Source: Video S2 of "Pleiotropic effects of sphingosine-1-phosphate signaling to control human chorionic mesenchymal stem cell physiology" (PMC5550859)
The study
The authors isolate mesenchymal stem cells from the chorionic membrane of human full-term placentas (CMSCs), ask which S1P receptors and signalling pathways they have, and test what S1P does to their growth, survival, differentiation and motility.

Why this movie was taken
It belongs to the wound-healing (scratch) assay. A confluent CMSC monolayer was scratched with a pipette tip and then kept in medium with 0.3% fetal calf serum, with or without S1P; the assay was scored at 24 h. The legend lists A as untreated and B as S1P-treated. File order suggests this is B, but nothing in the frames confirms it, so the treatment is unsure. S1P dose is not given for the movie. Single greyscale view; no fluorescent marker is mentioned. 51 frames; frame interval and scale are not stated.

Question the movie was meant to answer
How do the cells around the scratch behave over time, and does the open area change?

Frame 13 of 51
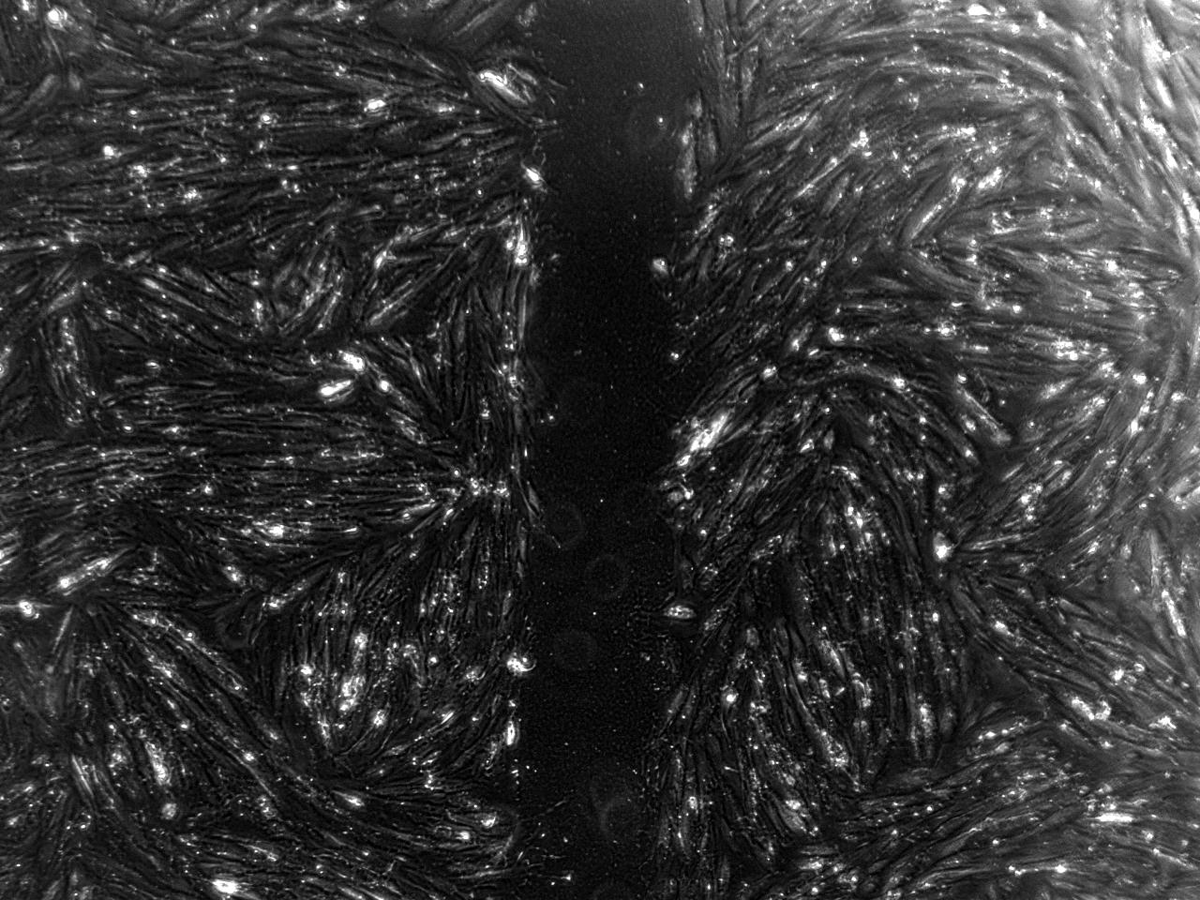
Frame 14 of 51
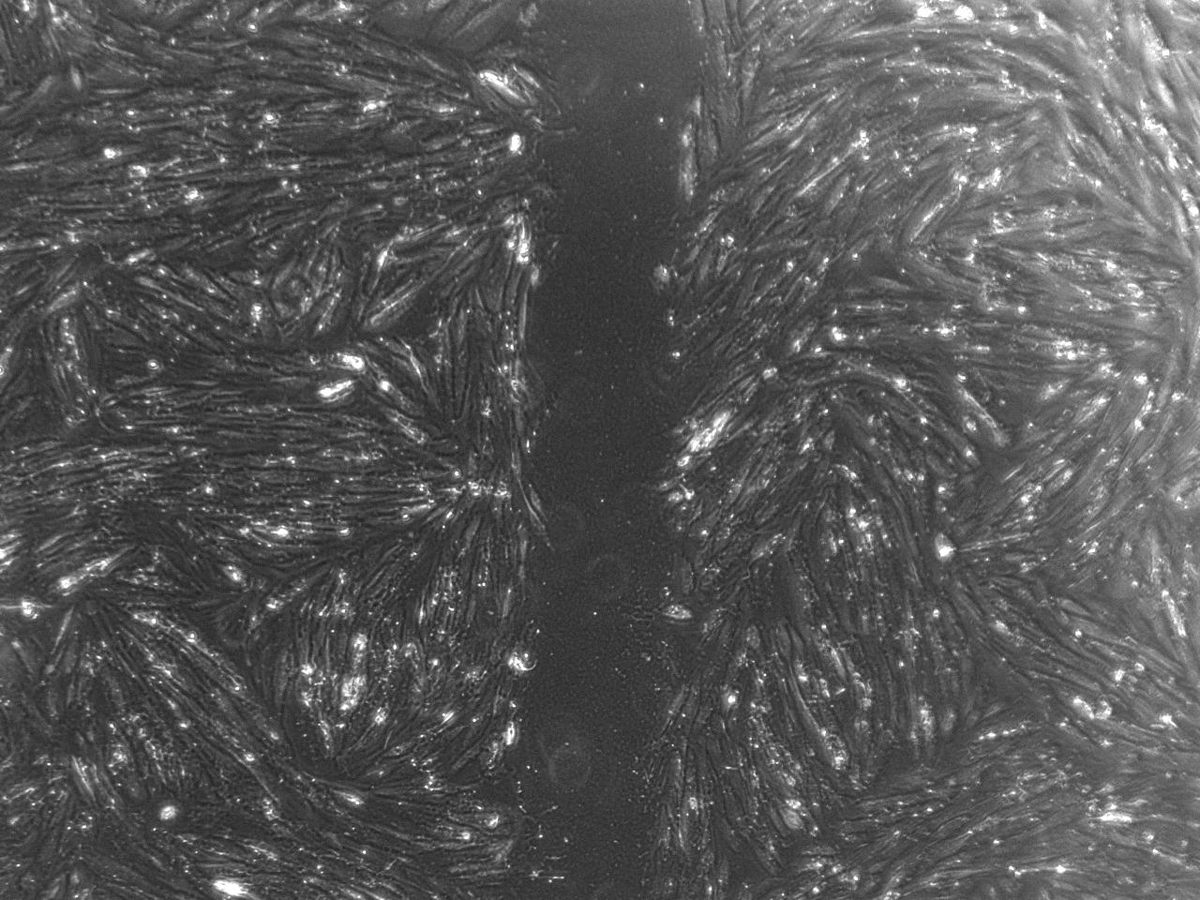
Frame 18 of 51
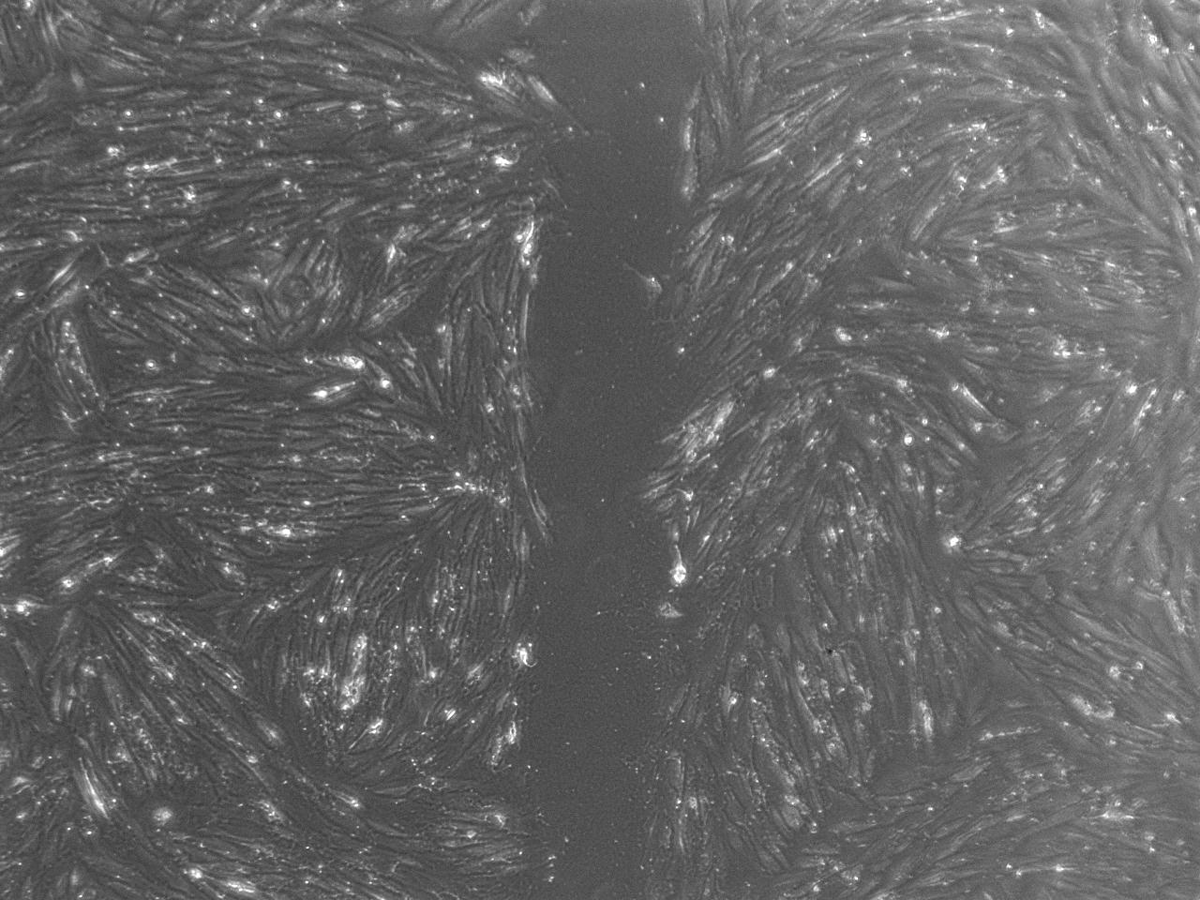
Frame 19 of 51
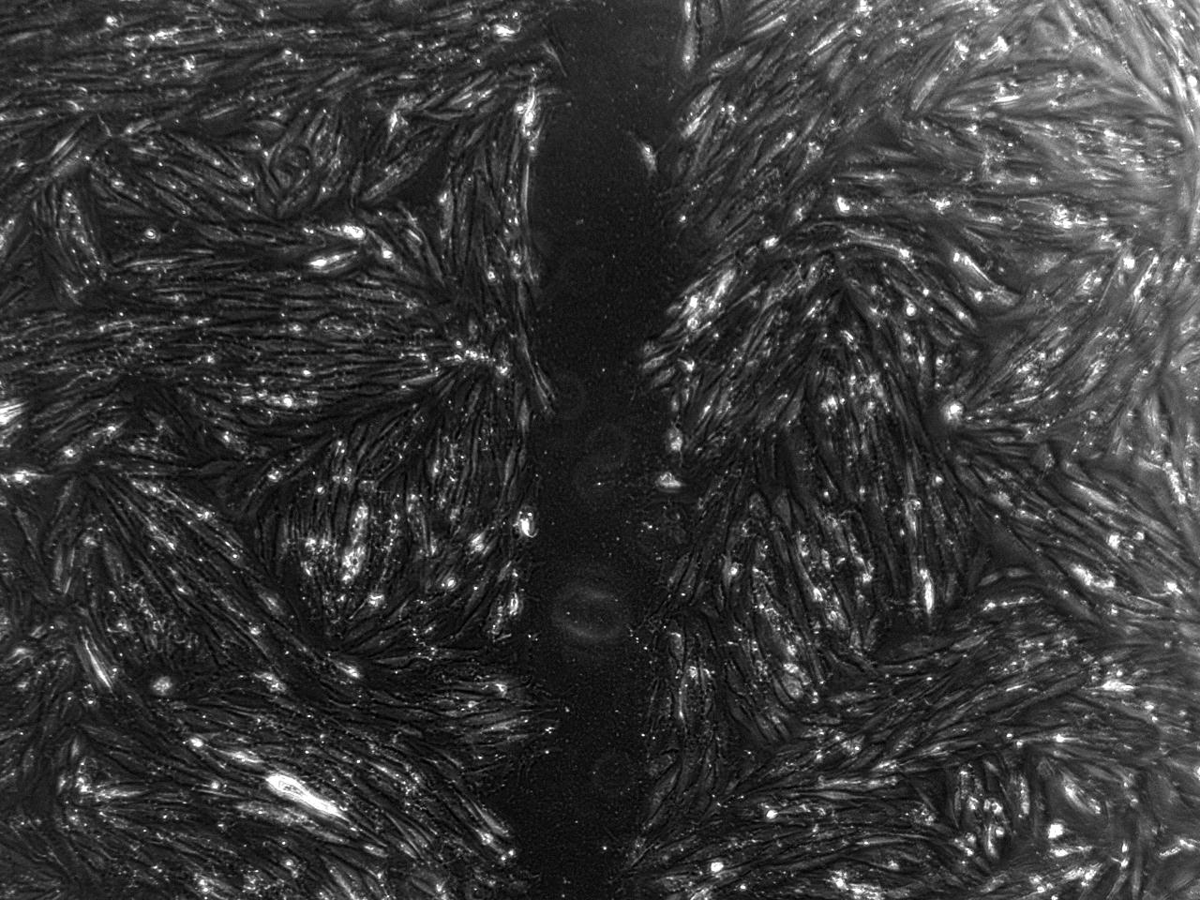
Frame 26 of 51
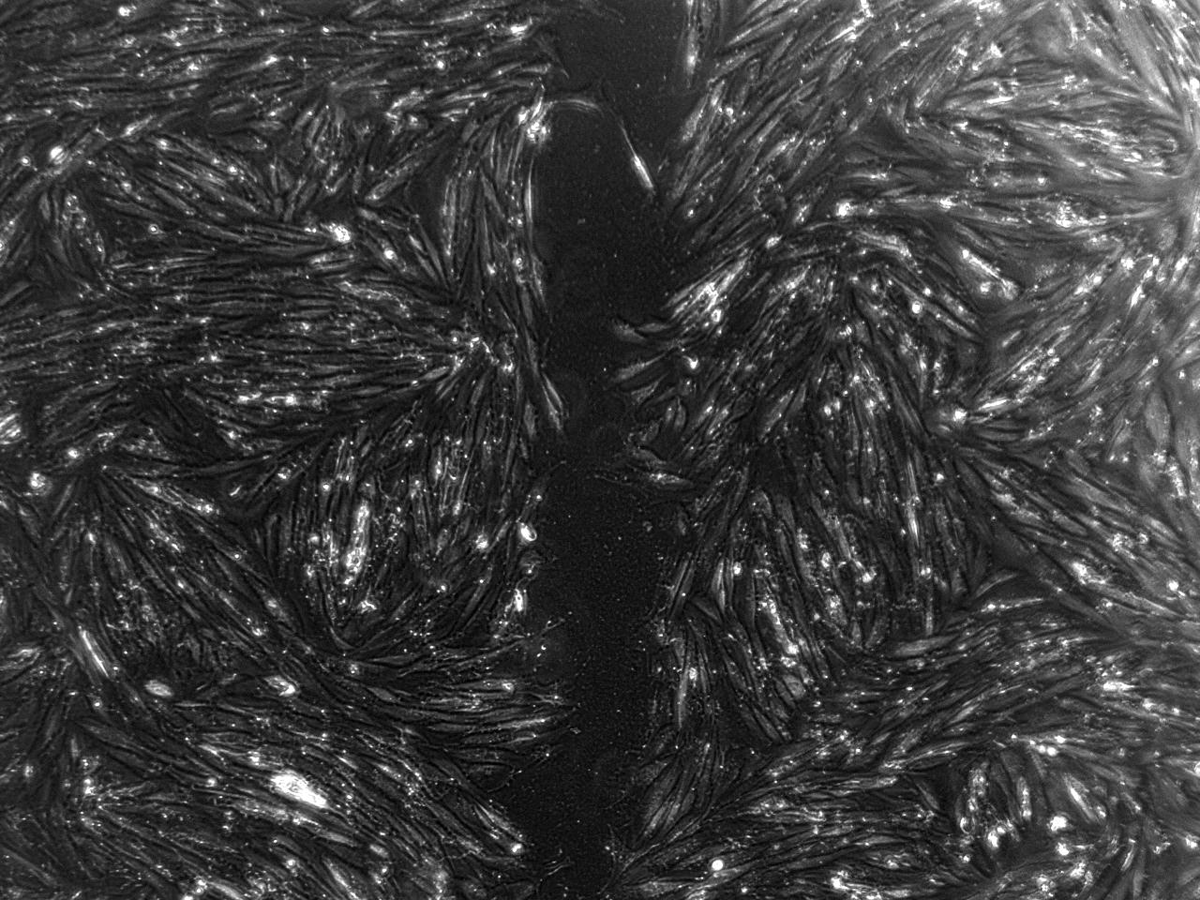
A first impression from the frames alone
Two opposite alignment defects appear to gather and exclude cells differently. The frames show an arch-shaped bend (resembling a +1/2 nematic defect) whose apex sharpens and fills with bright, granular cell bodies, mainly from about frame 19 to 51. Close by is a three-domain meeting point (resembling a -1/2 defect) with thin, dark patches beside it, clearest around frames 38 to 43. The notes record only that the bend persists. In other elongated-cell cultures, cells are known to accumulate at +1/2 defects and leave -1/2 defects. My inference is that a confluent stem-cell sheet redistributes cells at its defects while the wound closes elsewhere. The apex may also move slightly away from the three-way point, which would suggest active stress, but I cannot measure that by eye.

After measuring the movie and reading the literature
Stem cells creep through arch-shaped alignment faults
A pile-up of cells at the arch could not be shown; the arch and nearby three-way point are true opposite alignment faults in a sheet of placental stem cells, and at 11 of 12 long-lived arch-type faults in two movies cells crept from the head of the arch towards its tail.

The proposed gathering of cells at the arch failed, and the decisive test, nuclear density, cannot be run because nothing labels nuclei. What stands is that both alignment defects are real and that cells move through the arch type in a consistent direction.

After removing stage jumps of 46, 130 and 5 px, the arch is present from frame 1. Winding is +1/2 at the arch and -1/2 at the three-way point at three scales in three frames. Their separation stays near 145 px, so the arch does not retreat.

The arch core does not fill: brightness is flat and spots decline. The crest above it brightens because a few granular cells present by frame 20 draw together. The dark patch at the -1/2 does not grow, and another opens at the head of the +1/2. Negative defects look sparse in this movie, but in the other both signs do.

At 11 of 12 long-lived +1/2 defects (7/8 and 4/4) cells move head to tail relative to the sheet. The mean beats random sheet points (p=0.005) and swapped axes (p=0.004), though swapped axes give half the effect; among unselected detections 86% of 36 and 60% of 43 agree. This direction is that of a contractile nematic; active stress itself is inferred. Core motion is mixed: tail-ward in 4/4 in the second movie, both ways in the first, and slightly head-ward for the arch until frame 44.

At -1/2 defects 10 of 12 show outflow, p=0.01 pooled against a texture-matched null. Comparing the two signs directly gives only p=0.055 and 0.10, and +1/2 defects show no net inflow. Loss of cells there is therefore suggestive, and static poor packing remains as likely. A known injected convergence was recovered at about 70%. With one field per condition, all p values are optimistic.

The movie matches the untreated panel of Fig. 8a by eye; the other keeps its gap open. Fig. 8, the legends, Table S1 and the passages read do not treat alignment; the images of Fig. S4 were not supplied. The nearest opened paper, PMC10019763, reports tail-ward flow, and a stationary subset that accumulates cells and bilayers, in C2C12 and RPE1. Only the cell type would be new. Nuclei, many fields and a z-stack through the crest would settle whether cells accumulate, leave or layer.

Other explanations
1. Illumination or display as the whole cause of brightening: 0.1. Display swings before frame 19 and at 45-46, 50-51, but is stable in 19-44 and the brightening is local.
2. A few bright granular cells sliding together at the crest, with no rise in number: 0.6 for the bright apex; fits checks.
3. Static gaps where three domains pack badly: 0.45 for the dark patch. For: constant from f19, low proxies early. Against: pooled outflow, itself weak by label permutation.
4. PIV bias from sparse texture: 0.3 for the -1/2 outflow. For: forward flux correlates with texture (-0.39, -0.29), and correction reduced the main-movie p from 0.002 to 0.08. Against: pooled signal survives.
5. General sheet or wound-directed motion projected on the axes: 0.25 for the tail-ward flow. For: axis-swap null is itself 0.125. Against: observed value is twice that, and it repeats where the gap stays open.
6. Extensile activity driving the arch from the three-way point: 0.07. For: arch core creeps head-ward in f19-44. Against: separation unchanged, cell flow tail-ward.

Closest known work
PMC10019763 (opened at passages), C2C12 and RPE1 sheets: nearest. SAME: spindle-cell contractile nematic, core flow towards the tail, a stationary subset with head cells flowing to the core. DIFFERS: there cell density rises at the head and 14 of 15 final stationary defects form a crisscross bilayer; here density gain is not shown and layering is untested.
PMC10372565 (opened at passages), 3T6 fibroblasts on ridges: high density at +1 and low at -1 without collective inflow; cites accumulation at positive and dispersal from negative defects in other cells. DIFFERS: imposed integer defects, nuclear density, division as cause.
Kawaguchi et al. 2017 (neural progenitors, extensile, +1/2 accumulation): known only through those two papers; not found in PMC.
Abstracts only: PMC12247727 (glioma defects and apoptosis), PMC13469578 (model of holes at defects).
LEFT AS NEW: only the cell type, two fields of human chorionic MSCs. Ten searches found no such case.

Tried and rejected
Arch arriving at frames 13-19: stage jumps and display. Apex retreating from the three-way point: separation unchanged. Density gain at the arch core: absent in three proxies. Inflow at +1/2 defects in general: null. Forward-only -1/2 divergence (p=0.002, 0.004): weakened by time reversal and texture matching and by label permutation. My own earlier wording that defects are pinned in both movies: dropped, because 4/4 cores drift in the second. A check gave no output, rerun as a check. Nuclear density, division and layer height cannot be measured here.

